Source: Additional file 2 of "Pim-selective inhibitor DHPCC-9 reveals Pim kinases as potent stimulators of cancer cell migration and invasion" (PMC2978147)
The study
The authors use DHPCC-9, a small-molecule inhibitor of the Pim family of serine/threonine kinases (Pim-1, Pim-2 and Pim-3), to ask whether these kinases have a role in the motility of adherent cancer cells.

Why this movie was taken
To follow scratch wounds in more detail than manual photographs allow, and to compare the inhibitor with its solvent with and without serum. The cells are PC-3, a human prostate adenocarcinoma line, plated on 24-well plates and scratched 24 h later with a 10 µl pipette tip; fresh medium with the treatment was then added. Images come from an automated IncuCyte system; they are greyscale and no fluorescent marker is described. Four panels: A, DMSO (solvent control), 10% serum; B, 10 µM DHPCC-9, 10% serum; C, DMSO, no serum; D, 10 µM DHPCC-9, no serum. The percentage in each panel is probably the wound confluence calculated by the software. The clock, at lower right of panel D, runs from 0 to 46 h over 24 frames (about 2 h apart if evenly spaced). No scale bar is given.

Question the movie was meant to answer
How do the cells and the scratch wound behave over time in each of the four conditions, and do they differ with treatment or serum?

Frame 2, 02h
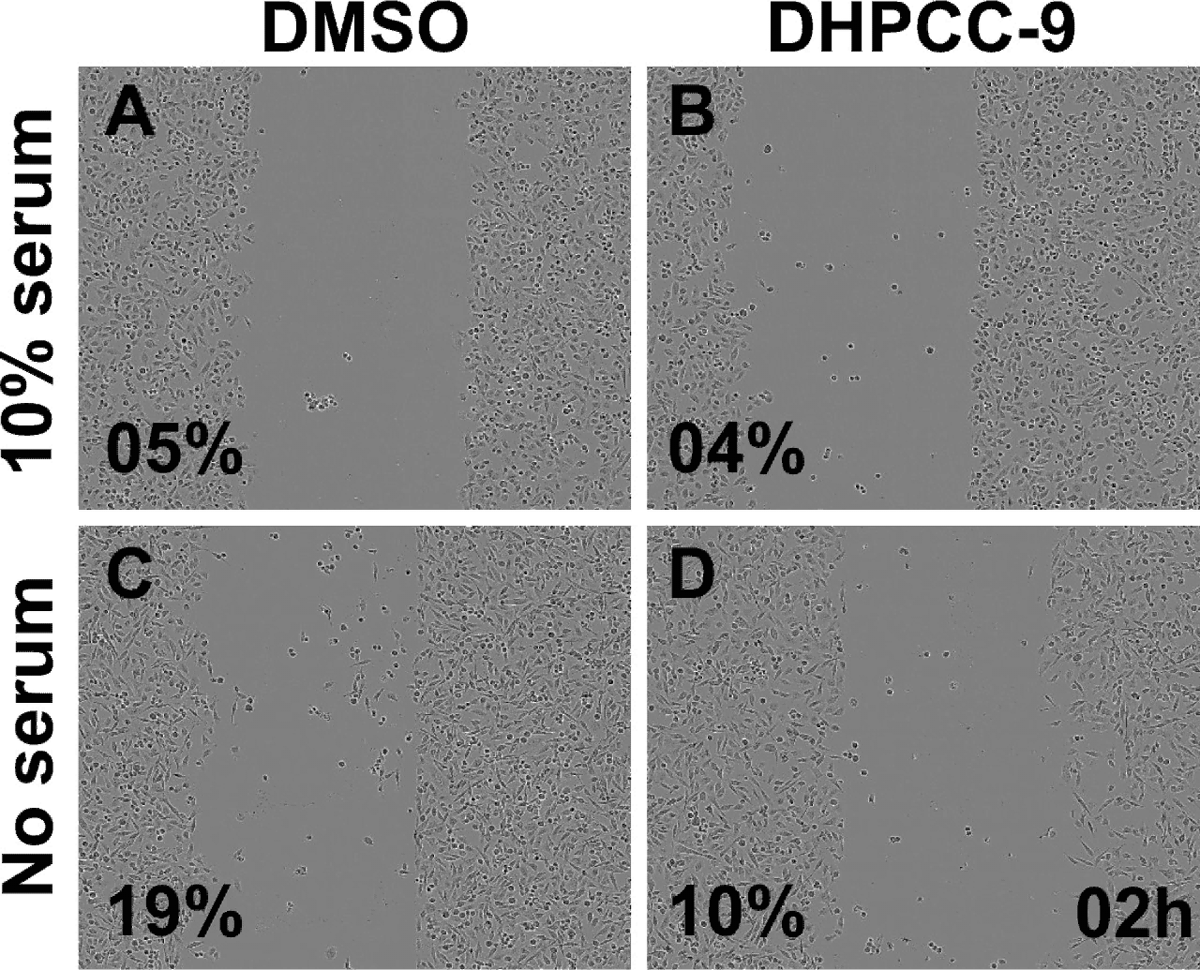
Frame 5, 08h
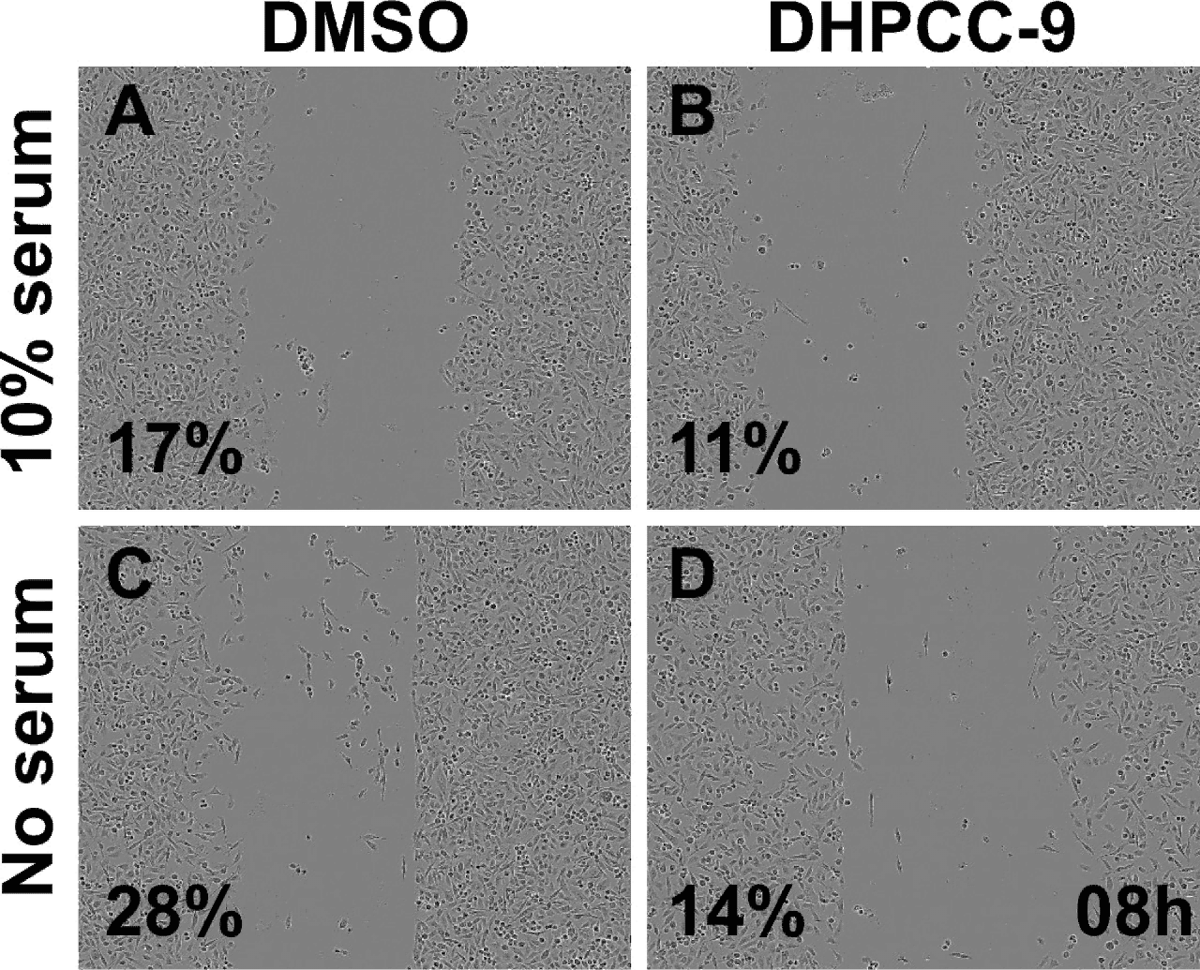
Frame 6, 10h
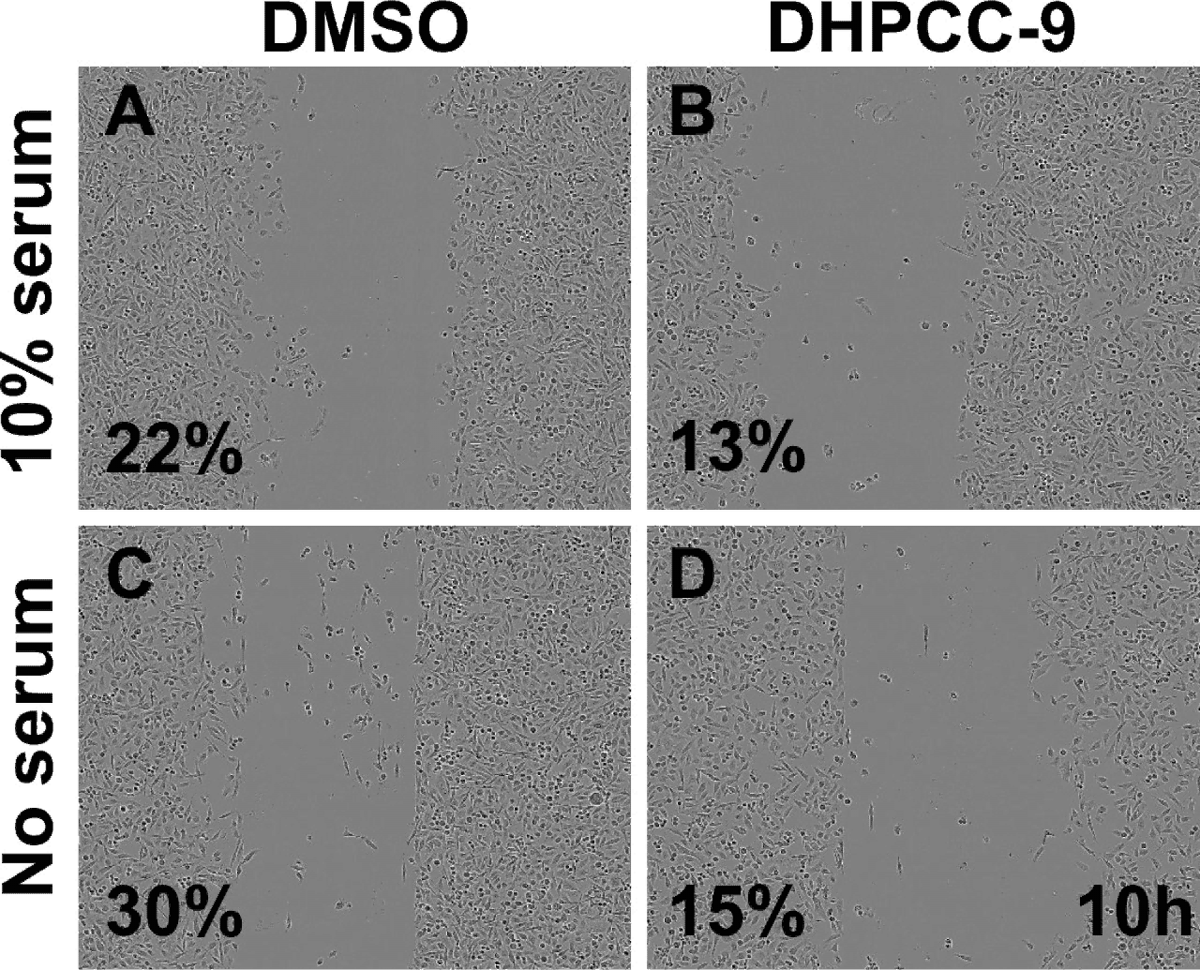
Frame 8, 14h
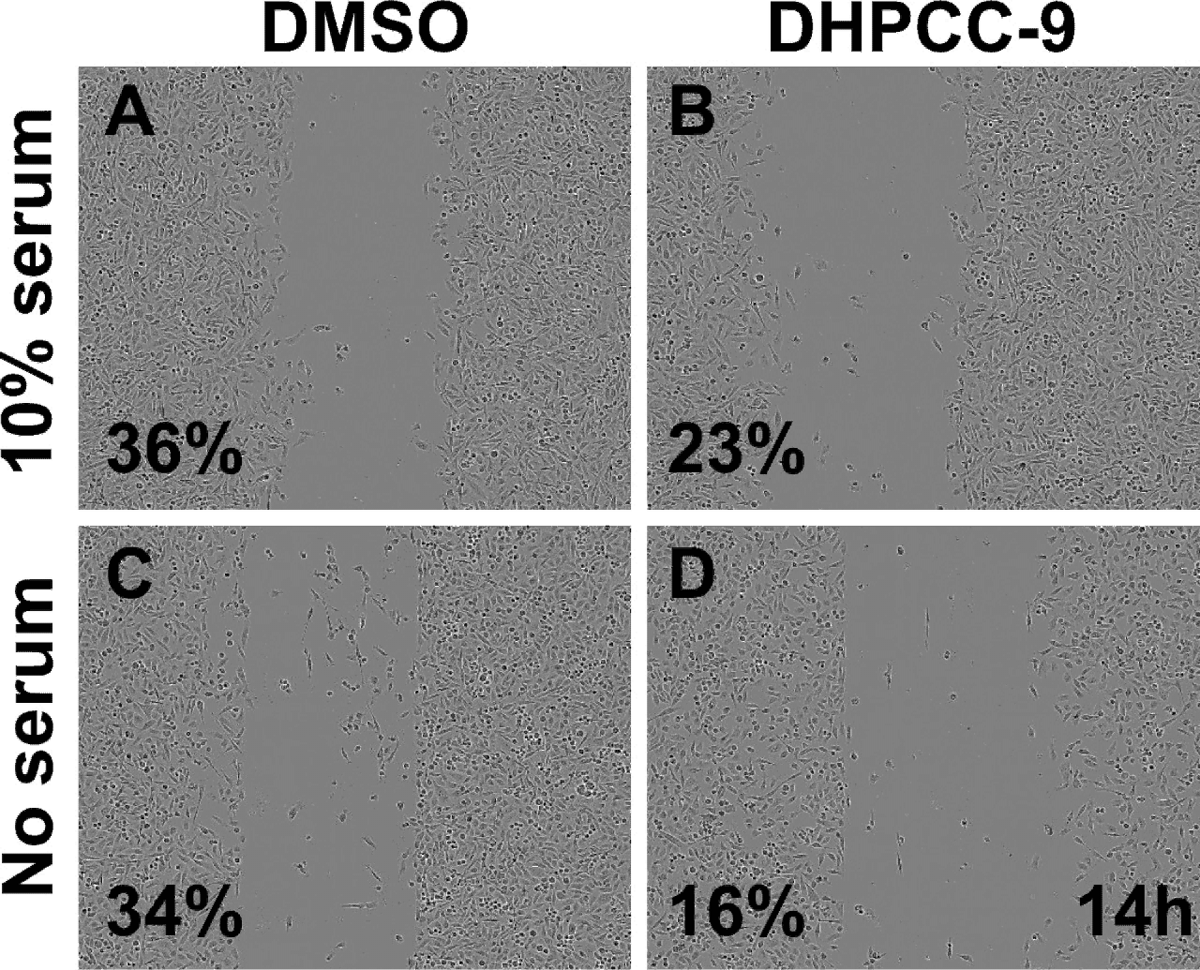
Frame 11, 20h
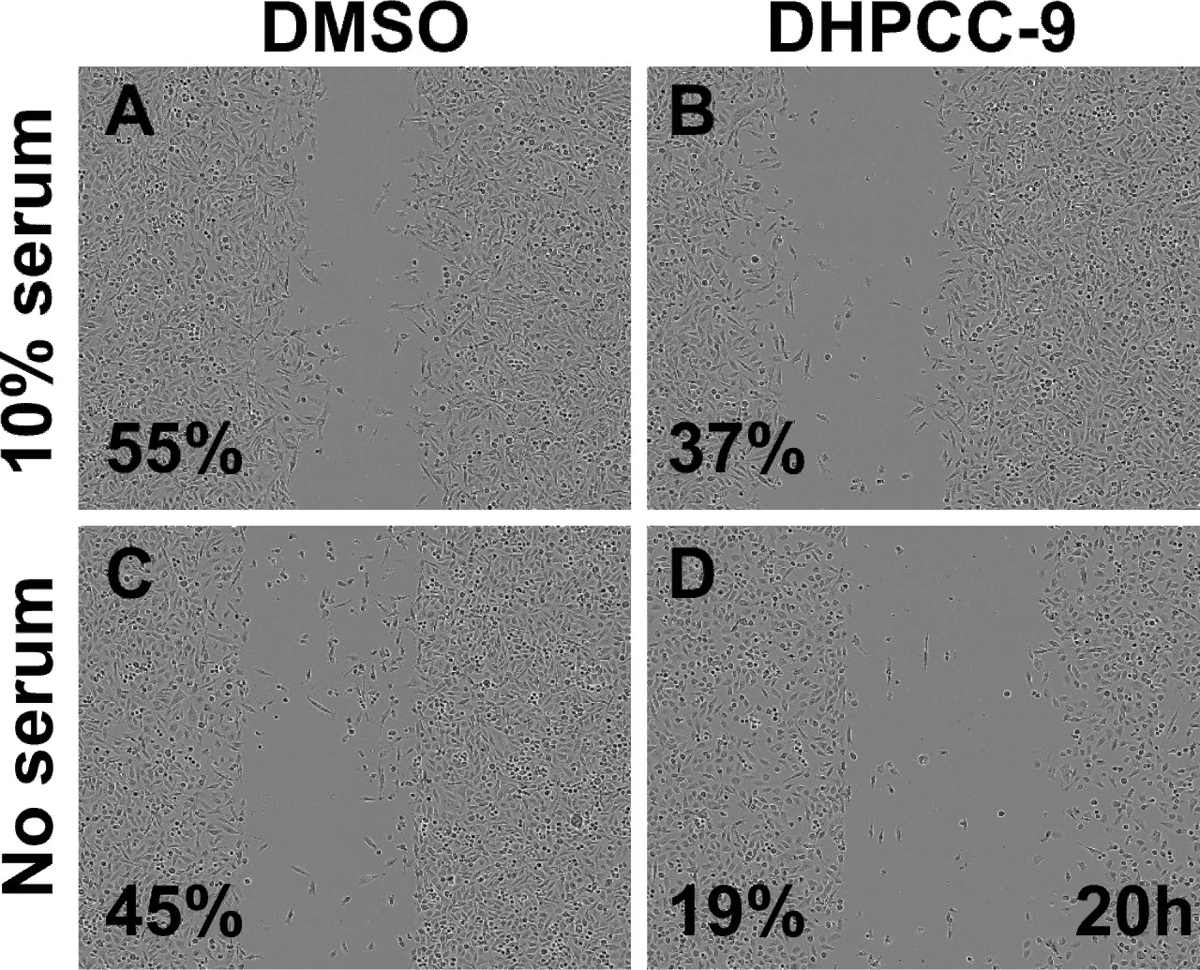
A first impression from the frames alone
Serum-free margins stop at straight lines parallel to the scratch, as if the cells reach a substrate boundary. Seen: C's right margin straightens by 2-4 h and is edged by cells stretched along the scratch. C's left margin crosses about a quarter of the gap and then stops at its own straight line by about 18-20 h. D's left edge moves only about 5% of the gap before holding a straight line to 46 h. The serum-fed fronts in A and B stay irregular and cross freely. Known: a pipette tip can damage plastic or strip matrix, and serum supplies attachment proteins. Inference: the initial cell-free zone may be wider than the strip the tip actually scraped, because the sheet peeled back. Cells then quickly re-cover plastic that still carries matrix and stop at the scraped strip unless serum recoats it. Serum-free closure would then measure two things: the distance to the scrape boundary and the ability to cross it. This would also confound the C versus D comparison, because D began almost on its line.

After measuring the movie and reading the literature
Serum-starved cells stop at straight lines along scratch
Without serum, three of four scratch-wound edges came to rest on straight lines parallel to the scratch, most likely the border of the strip the pipette tip damaged; this cause was not tested, and cells without the Pim inhibitor later crossed the lines.

No test of cause is possible with this movie: there is no matrix stain, surface image, coated dish or insert-made gap. What can be checked is whether the margins stop on straight lines, and in the serum-free wells they largely do.

Three of four serum-free margins hold a line. In the DMSO well (C) the left margin starts ragged near 104 px, crosses to 166 px within about 6-14 h, and stays at 163-175 px; the right margin straightens at 335 px by 4 h and holds to 22 h. In the inhibitor well (D) the left edge moves 7 px and holds to 46 h. Split into eight row blocks, the main delay falls within 10 px of the same position in 6, 6 and 7 blocks. Cells at these lines lie along the scratch much more than monolayer cells do. In D's gap 85% of 81 elongated object-frames lie within 15 degrees of the scratch. D's right margin is mostly ragged and reaches a line only in its upper rows.

The stop is not absolute. C right crosses near 20 h, and occupancy just inside C's left line reaches 0.46. In serum I find no clear line in any of four margins. I had read small arrival delays in A and B as the same line; block agreement (A left 1/8, B left 4/8) does not support this. A shuffled-row test of delay size failed even on the visible lines, so it says nothing either way.

The best account is the edge of the scraped strip, about 75%. C left refills bare surface and then halts, which general loss of motility does not predict. Coating loss and grooves cannot be separated; no groove is visible.

The reader's confound claim is only partly right. C right and D left both begin on their lines, but only C crosses; on the outer rim C left fills to 0.93 and D right to 0.42. Starting position alone does not create the difference, though it distorts the percentages. That rests on one margin pair.

The paper plots the two-phase serum-free curve and shows the straight inner edge in Additional file 1 without comment; its text speaks of reduced migration. Figs 3 and 7 show manual wounds with drawn edges and cannot test it. The nearest opened paper, PMC6718675, found tip-made grooves but no slowed closure; PMC9954450 states that scratching removes coating. What is left as new is this serum-free example. Insert-made gaps, coated and uncoated, would decide it.

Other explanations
1. Serum-free cells simply lose motility, with no boundary (about 15%). For: no serum slows C and D; D right is ragged and slow. Against: C left halts within 10 px in 6 of 8 row blocks after advancing 62 px, and D left keeps a straight edge with aligned cells.
2. Physical groove or ridge rather than lost coating. This is a version of the best explanation, not excluded. For: scratch-parallel cells in D; AFM grooves in PMC6718675. Against: that paper saw no slowing of closure, with serum in its culture medium.
3. Edge tension or an actin cable straightening the margin (about 5%). For: edge cells lie parallel. Against: isolated cells in D's gap align too. No actin marker, so untested.
4. Debris on the edge (about 3%). Against: none continuous is seen.
5. Imaging or mask artefact (about 2%). Against: cells physically line the edge, and C cells later cross it.

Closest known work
Nearest, PMC6718675 (opened): AFM shows pipette-tip scratches raise plate relief from within 40 nm to 160 nm with grooves parallel to the scratch. Same: scratch-parallel surface damage. Differs: it concludes no impediment to closure, culture medium with 10% FBS, no arrest line.
PMC9954450 (opened): states scratching removes the matrix coating; its microfluidic wound keeps fibronectin. Differs: microglia, no hidden boundary.
PMC3795020 (opened): scratch and insert assays gave similar results in corneal cells; a counter-example with 5% FBS present.
PMC12731330 (abstract opening only): lists matrix damage as a limit of scratch assays. PMC9138674 (abstract opening only): ECIS fence keeps the coating intact.
PMC521074 (opened) and PMC12723282 (opened): no arrest line in the passages read.
Left as new: a time-lapse example in serum-free PC-3 cells of margins refilling a rim and then stopping on straight lines.

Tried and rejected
Hidden line in serum wells: suggested by arrival jumps, then dropped because row blocks disagree (A left 1/8; B left 4/8 equivocal), and with it the graded A<B<C<D delay. Row-shift null for delay size: no power, since it fails on the visible C and D lines. Grooves in time-median background: none seen. First front tracker crashed; the rewritten one is unreliable with floating cells in the gap (C right) or after closure. Starting on the line as the whole cause of C versus D: rejected. The rise near 20-24 h common to the curves is unexplained. Literature searches found no arrest line at a scrape boundary.

